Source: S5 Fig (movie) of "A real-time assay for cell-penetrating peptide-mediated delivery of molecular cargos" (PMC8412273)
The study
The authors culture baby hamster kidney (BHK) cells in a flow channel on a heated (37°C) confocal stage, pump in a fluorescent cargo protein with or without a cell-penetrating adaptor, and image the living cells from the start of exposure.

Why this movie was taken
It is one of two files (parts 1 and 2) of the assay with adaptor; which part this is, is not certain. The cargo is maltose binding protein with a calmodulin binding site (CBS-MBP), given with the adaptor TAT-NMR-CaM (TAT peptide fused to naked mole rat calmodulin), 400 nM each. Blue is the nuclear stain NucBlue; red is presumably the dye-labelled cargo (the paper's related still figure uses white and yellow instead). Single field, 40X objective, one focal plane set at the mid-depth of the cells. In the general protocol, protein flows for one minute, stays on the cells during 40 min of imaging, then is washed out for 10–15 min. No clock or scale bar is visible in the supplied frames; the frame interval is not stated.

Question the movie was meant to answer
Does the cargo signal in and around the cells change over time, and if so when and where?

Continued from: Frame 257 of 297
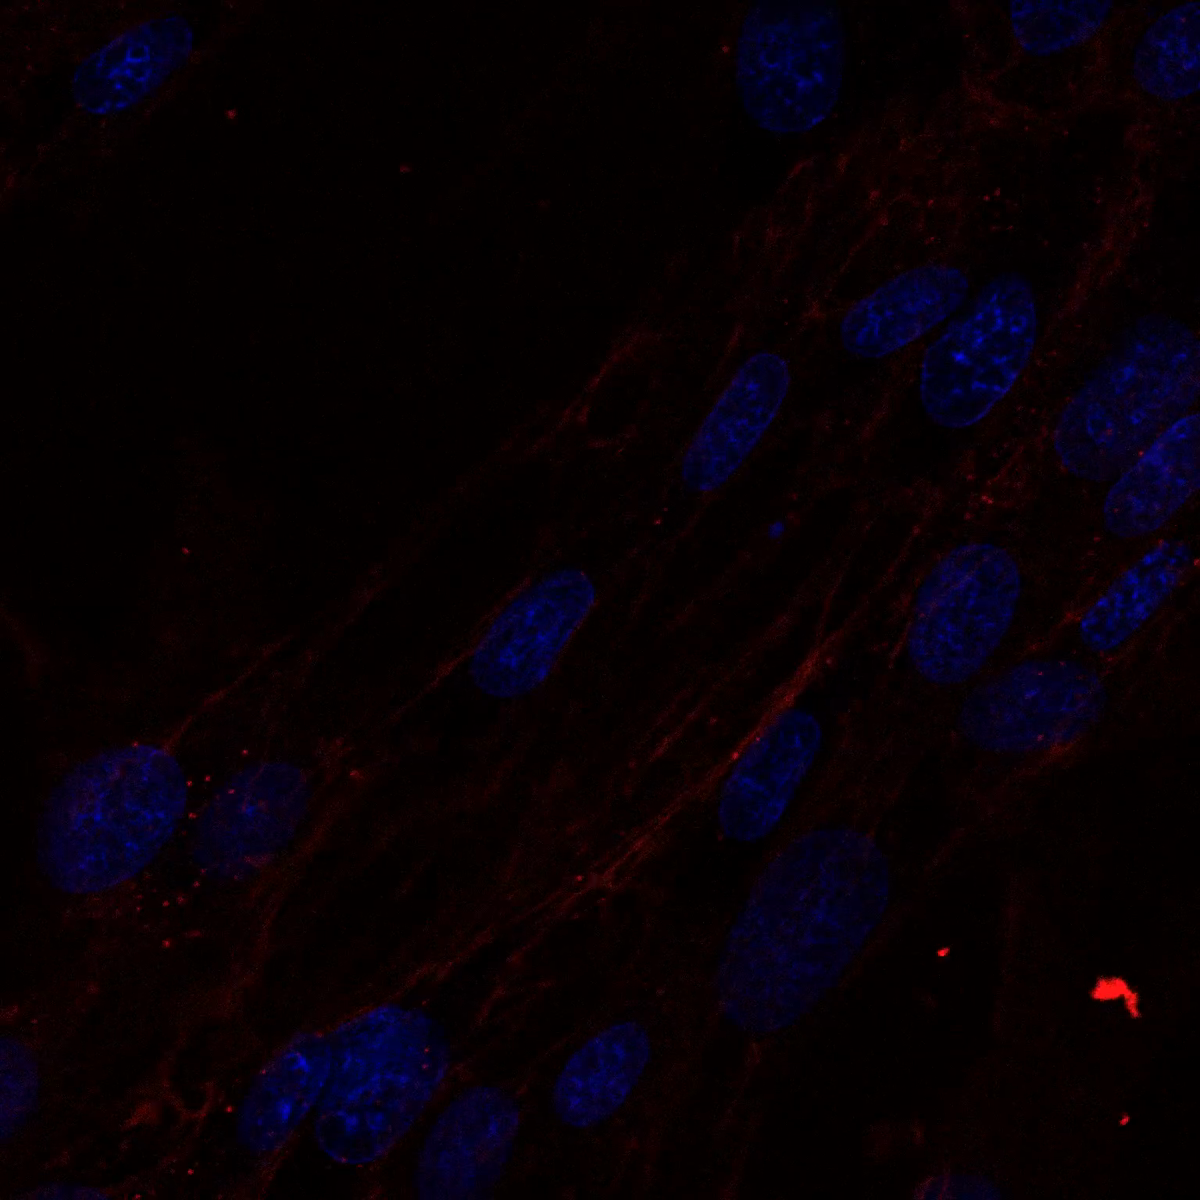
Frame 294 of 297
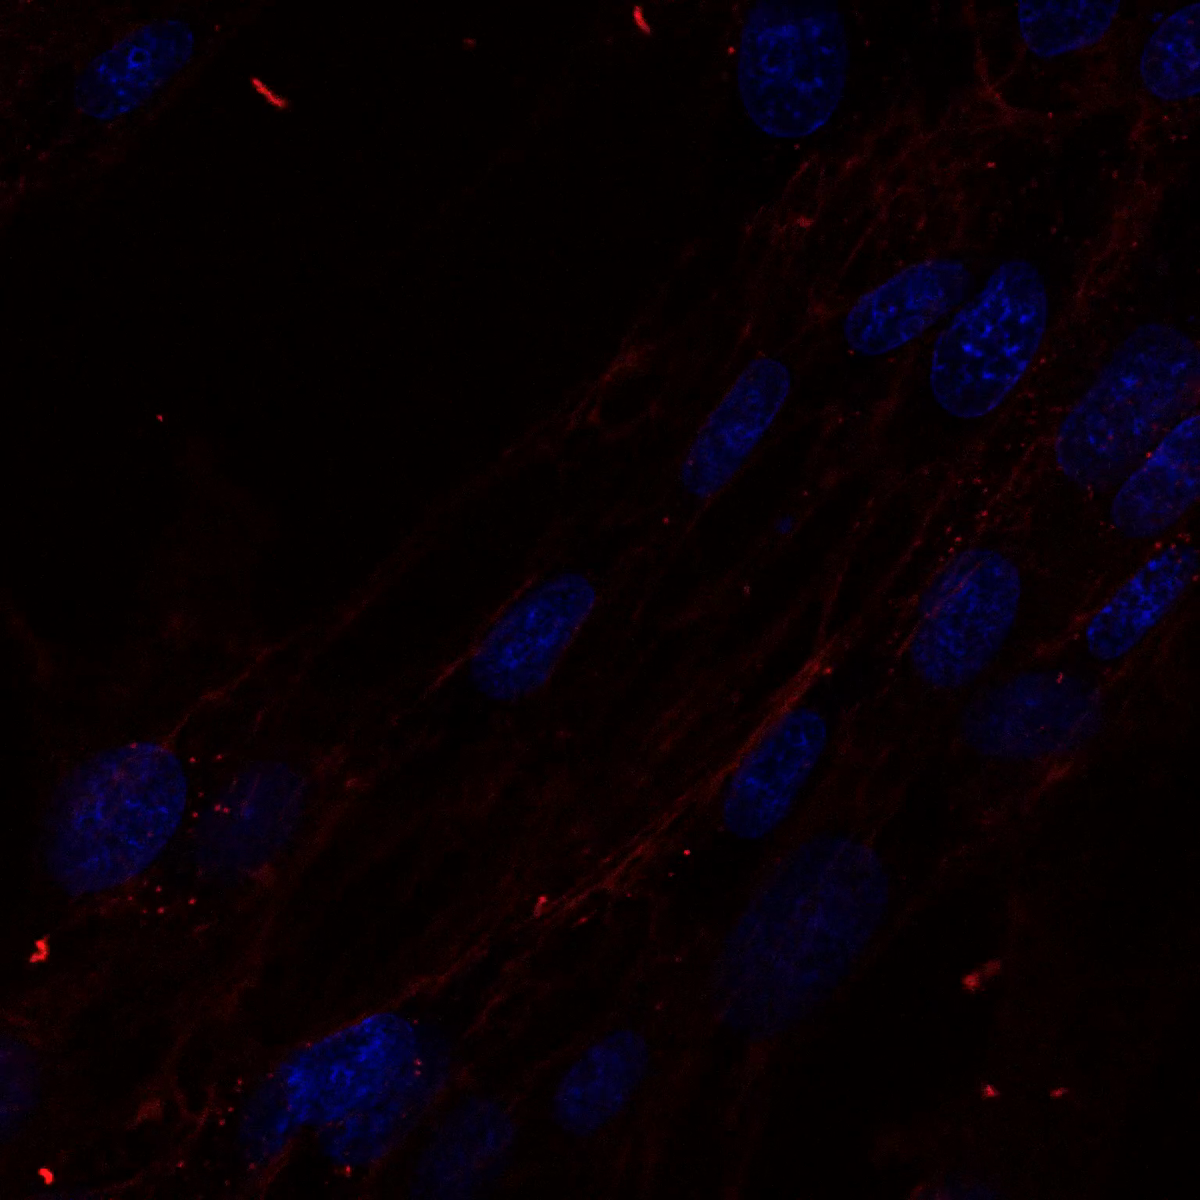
The BHK cells end this interval with cargo retained as a surface- or matrix-like mesh plus fine puncta around several nuclei, the strongest hint of endocytosis so far but not proof. Specks beside and below the leftmost pair persist as its smaller nucleus fades. Others now stand out around the overlapping nuclei and between the oval nucleus and those above it. Visibility at more than one focal level, and recurrence near nuclei, fit early endosomes that still trap cargo, although stuck aggregates could look alike. The overlapping nuclei merge again as focus shifts, so some of the gain there may be focal.

The long streak holds its layout, and no cytosolic haze or nuclear filling suggests endosomal escape. The large clump tumbles almost in place until about frame 275, then drifts to the field edge and is gone by 294. Other aggregates still enter and leave, so clearance of the medium is not evident. All nuclei remain in interphase, without apoptotic chromatin.

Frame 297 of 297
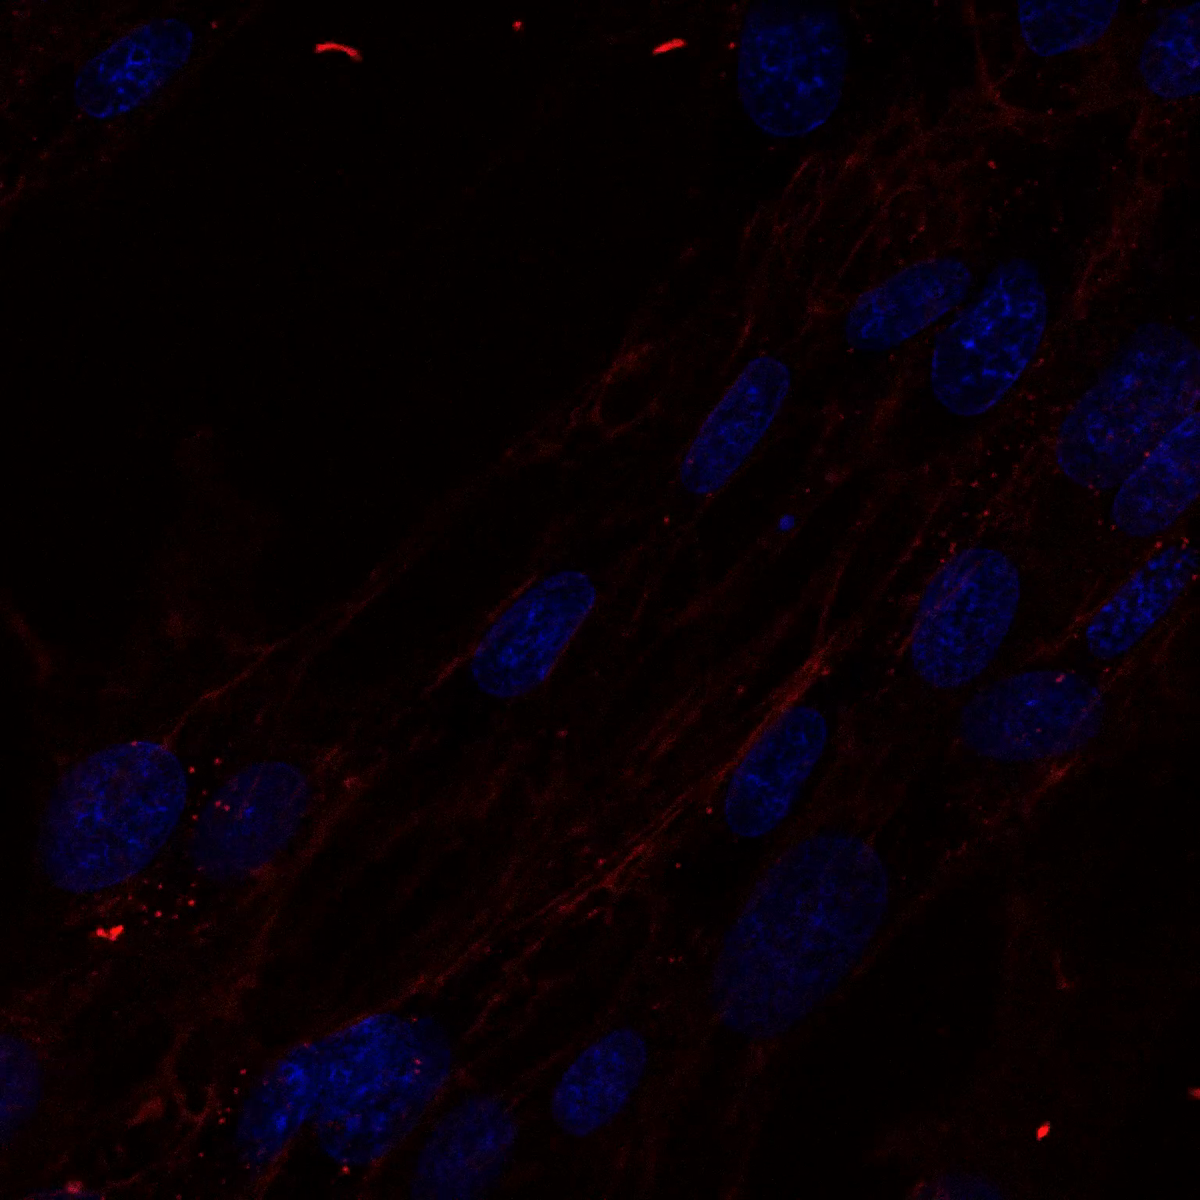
The BHK cells end the movie with fine cargo puncta held in place while large aggregates are still mobile around them. Between and below the leftmost pair, the puncta keep nearly the same arrangement as the smaller nucleus dims and then returns with the small DNA-positive body. A bright aggregate meanwhile moves in from the side, turning at each step, and stops near the lower puncta. This contrast shows the puncta are anchored, but their stillness fits particles stuck to membrane or matrix as well as resting early endosomes. Directed transport, which would favour endosomes, is not seen.

The streak and mesh persist. A bright particle on the streak is gone by frame 295, and rods outside the cell band keep rotating, so washout is not evident here. Overall, the cells gained extranuclear cargo, first as border-like threads, later as puncta. With no cytosolic haze or clear nuclear filling, endocytosis is plausible and cytosolic release undetected.

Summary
TAT is expected to attach the calmodulin–cargo complex to anionic sugars on BHK cells. In other work from this adaptor system, endocytosis follows, and falling endosomal calcium is thought to loosen calmodulin's grip [PMC9720253]. Times are frame numbers; if the movie spans the protocol's 40 min, one frame is about 8 s.

The cells showed no clear cargo signal through frame 6. Cargo entered the medium at frame 7 and was nearly level by frame 10, with cell bodies standing out as dark silhouettes that excluded it. Streaks along the cells' long axes rose from about frames 16–20. The main streak was about twice as bright as the medium by 26 and five times by 73, then kept brightening ever more slowly until it levelled off by about 270. A branching mesh joined it, fitting cargo held on cell surfaces or matrix. The medium stayed nearly level throughout. Fine anchored puncta appeared beside the leftmost pair from about frames 121–145; across the field bright ones rose from roughly a dozen near frame 116 to about 75 at 191 and over 150 at the end. These could be early endosomes or stuck particles. Larger aggregates drifted and tumbled throughout. No uniform cytosolic haze or clear nuclear filling developed, and the nuclei stayed in interphase without overt apoptosis.

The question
Yes, cargo signal changed over time. Frames 1–6 are the dark baseline; frames 7–15 show exclusion; frames 16–73 show the first gain, as border-like threads; frames 73–270 show these still gaining; frames 145–297 show puncta accumulating. Puncta persist and increase through repeated focal shifts, so focus alone explains them poorly.

In the paper's no-adaptor control (S6), cargo reaches the medium but cells stay darker than it to the end, with no threads and no comparable puncta. Its medium is only about half as bright and one field is shown, but the contrast is large. The gain therefore probably depends on the adaptor, though this does not separate TAT from the rest of it. Bright mobile aggregates do form in that control, so they are cargo clumping without the adaptor and not a sign of delivery. The companion part (S4) continues this field: the medium ends at about a third of its level while threads and puncta remain, so both are bound or internalized rather than free.

"Around the cells" is well supported, and "in" is plausible but unproven. Without a membrane marker or depth sections, endosomes cannot be separated from surface particles; in related work with a different adaptor and GFP cargos, many puncta were judged likely to be surface associated [PMC13354093]. Several nuclei stayed darker than the medium to the end. Over others, including the larger of the leftmost pair, haze matched that of the surrounding cell; overlying membrane is likely, but diffuse cargo inside cannot be excluded.

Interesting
1. Puncta cluster near some nuclei, especially the leftmost pair and those at the right of the field, while neighbours show few. Most wander only slightly, without clear directed transport. Cells may differ in endocytic activity or surface sugars; uneven focal depth is an alternative. Confidence is moderate for the pattern, low for the cause. Test with z-stacks, Rab5 or EEA1 markers and endocytosis inhibitors.

2. The thread mesh keeps its layout for most of the movie while it brightens, and threads cross an oval nucleus. Some cargo may be trapped on extracellular matrix, which would compete with uptake. Confidence is low to moderate. Test with heparinase, fibronectin co-labelling and a membrane dye.

3. Nuclei shift unequally: the upper member of the overlapping group slides onto its left neighbour between about frames 145 and 220, and the small DNA-positive body travels in much the same direction as the nuclei above it. Cells probably crawl over one another, or nuclei move within them, and the body may be a micronucleus carried along. Confidence is high for relative movement, low for the mechanism. Test with membrane and lamin labels, drift-corrected tracking and untreated controls.

